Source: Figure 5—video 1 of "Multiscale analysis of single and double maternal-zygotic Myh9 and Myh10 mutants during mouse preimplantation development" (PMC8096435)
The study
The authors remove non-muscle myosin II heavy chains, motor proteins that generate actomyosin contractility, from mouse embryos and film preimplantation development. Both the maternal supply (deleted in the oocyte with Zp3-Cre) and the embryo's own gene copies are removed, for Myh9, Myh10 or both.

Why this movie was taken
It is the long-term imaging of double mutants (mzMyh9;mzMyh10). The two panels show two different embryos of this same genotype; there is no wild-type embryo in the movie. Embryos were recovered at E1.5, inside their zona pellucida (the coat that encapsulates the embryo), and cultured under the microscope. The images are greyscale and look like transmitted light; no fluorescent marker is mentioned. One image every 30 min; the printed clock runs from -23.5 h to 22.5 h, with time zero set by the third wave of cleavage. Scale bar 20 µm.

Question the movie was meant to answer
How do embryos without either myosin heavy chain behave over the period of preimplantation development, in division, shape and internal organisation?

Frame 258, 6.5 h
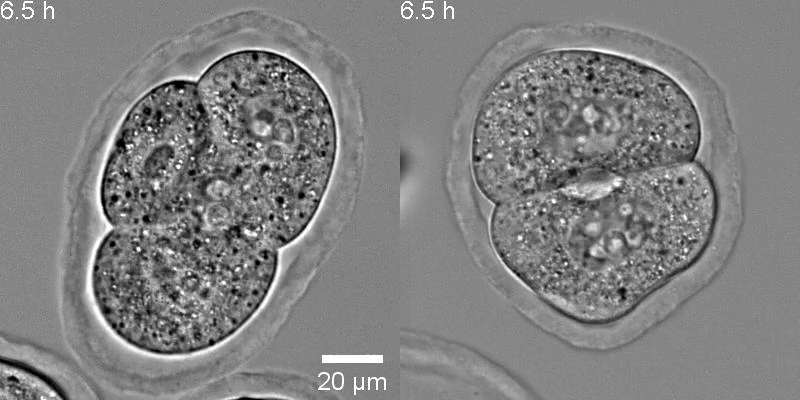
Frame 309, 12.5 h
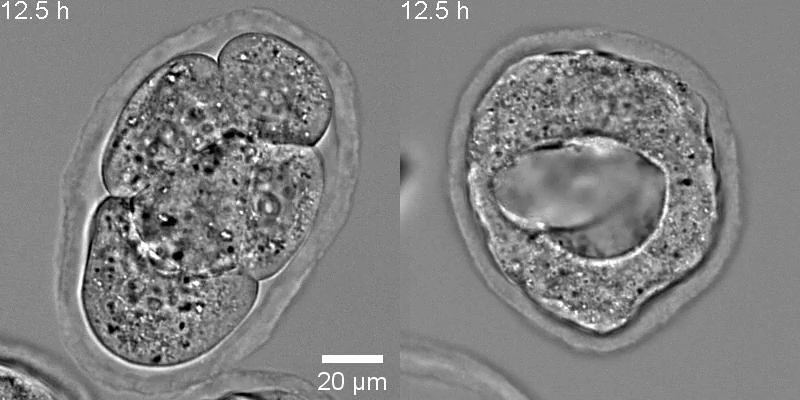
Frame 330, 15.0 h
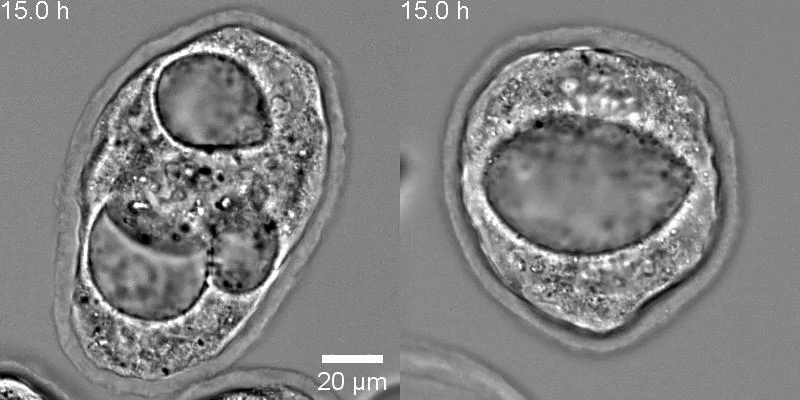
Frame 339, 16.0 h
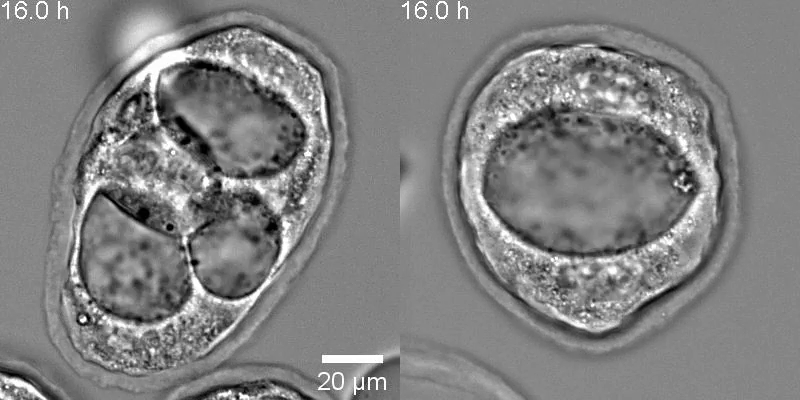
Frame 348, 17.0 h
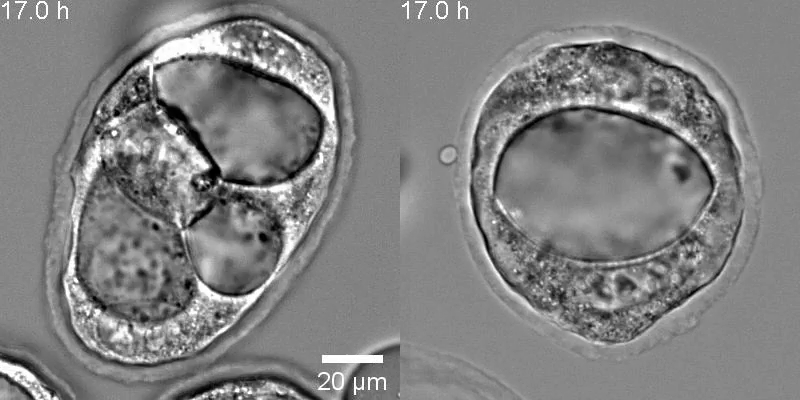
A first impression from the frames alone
The embryo with fewer cells opens its lumen about seven hours earlier. A clear pocket appears along the single contact at about 5.5 h with only two cells present. The four-cell embryo of the same genotype shows fluid only at about 12.5-13.0 h, although their mitotic waves are nearly synchronous. If a shared developmental clock alone set lumen onset, both should open together. Guesses: higher ploidy may raise pump expression per cell; one broad flat contact may trap fluid more easily than several small ones; or weak cortical tension may let fluid part the cells. With one embryo per class, this is only a lead.

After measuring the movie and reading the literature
Two mutant embryos fill hours apart
In one pair of myosin-less mouse embryos, the one with two cells began to fill with fluid about six to seven hours before the one with more cells, but a one-cell mutant and three fused embryos in the same study were not early, so fewer cells is not shown to be the reason.

A blastocyst's cavity forms when cells pump fluid into a sealed space. The movie shows two mouse embryos lacking both main myosin II heavy chains, and the first reader noticed that the one with fewer cells filled earlier. This is one pair; the decisive test, many double mutants scored for onset against cell number and contact geometry, cannot be run on these movies.

The timing is real in the displayed plane. In the two-cell embryo a bright lens is absent at 5.0 h, appears on the only contact at 5.5 h, and lengthens from about 12 to 23 µm by 7.0 h, then grows into the cavity. In the other embryo I saw no pocket in 14 time points viewed from 4.5 to 12.0 h, then slits at 12.5 h and two pockets at 13.0 h. The lag is 7.0 h at first sight, about 6.5 h by a 20 µm rule and 5.5 h by a cruder automated measure. Hidden microlumens are not excluded.

The second embryo is not four-celled when it opens: it divides at about 10.5-11.5 h. The two-cell embryo opens about 5.5 h before its own fourth mitosis. Cell number, contact shape and recent division therefore vary together.

The rule does not repeat where cell number is lowest or was manipulated. The single one-cell mutant forms its first vacuole at about 12-12.5 h, and 0 of 3 fused normal embryos opened before their control; the authors report concomitant lumens. Neither is a matched control: the mutant is heterozygous and has no contact, and fused embryos keep myosin.

Some evidence goes against plain variation. The two-cell embryo lies at or beyond the early edge of the plotted group. Double mutants as a group open at about 12 h against about 23.5 h in normal embryos, and single Myh9 mutants are also earlier, although myosin loss, slower cycles and staging are confounded with cell number. Fused groups start slightly earlier on average, within overlapping errors.

The paper prints both onset times in Figure 5A, 25.5 and 31.0 h, without discussing the gap. Figure and video disagree by a whole cycle about which division is third. The discussion already concludes that lumen formation is not linked to cell number.

Conclusion: a confirmed difference between two embryos, already printed; individual variation or staging is the likeliest cause, inferred rather than shown. Early opening at one broad, undisturbed contact under low tension remains possible and untested.

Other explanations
1) Contact geometry with weak tension: one broad, long-lived contact traps fluid early, while LEFT's contacts are remodelled by divisions. About 15%. For: RIGHT fills mid-contact; LEFT opens just after division; the one-cell embryo has no contact and is late. Against: one pair only; one-cell embryos accumulate fluid without contacts. Test not possible here: contact area and seal markers in many embryos.
2) Fewer cells, or higher ploidy with more pumps per cell. About 10%. For: the between-genotype trend above. Against: 0 of 1 one-cell mutant and 0 of 3 fused embryos early; similar growth rates reported. Pumps and ploidy were not measured in these embryos.
3) Missed out-of-plane lumens in LEFT removing most of the lag. About 10%. For: one displayed plane; outline rise before onset (unreliable). Against: no pocket in 14 of 14 viewed time points from 4.5 to 12 h, then two large pockets within an hour. The other two planes are not available.
4) Developmental ages not aligned: part of the preferred reading. Mitoses look nearly synchronous (about -20, 0 and 10-11.5 h), which argues against a large cell-cycle offset but does not prove equal age.
5) Artefact or splice: about 3%; the cavity grows continuously. The remaining few per cent are for other causes.

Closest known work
PMC8096435 (source; the only paper opened): same two embryos, both onset times printed; cell-number independence tested by fusion and argued. Left as new: only the remark that, in this one pair, the two-cell embryo is the earlier. It cites Tarkowski 1959/1961, Smith and McLaren 1977 and Snow 1973 on cavitation not being set by cell number (known to me here through the source, not opened).
PMC10656516 (abstract opening, a check, not opened): hydraulic microlumens at adhesions; relevant to the contact rival.
PMC6912163 (abstract opening, a check, not opened): vesicles secreted into intercellular space at lumen onset.
PMC7812486 (abstract opening, a check, not opened): early versus late blastocoel formation among normal mouse embryos, associated with sex.
Six searches showed no paper reporting earlier cavitation with fewer, larger cells; this is a limited search.

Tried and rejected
Whole-embryo outline to detect hidden fluid: captured zona, discarded. Low-texture area: missed early pockets; replaced by hand length plus the disc measure. Panel-jitter correlation to prove simultaneous filming: at most about 0.4 at scattered lags, uninformative. Figure 8 video 2 as a timing test: the fused cell has vacuoles from the start. A simple 'fewer cells, earlier' order within myosin mutants: 1 of 2 few-celled embryos early (two-cell yes, one-cell no).

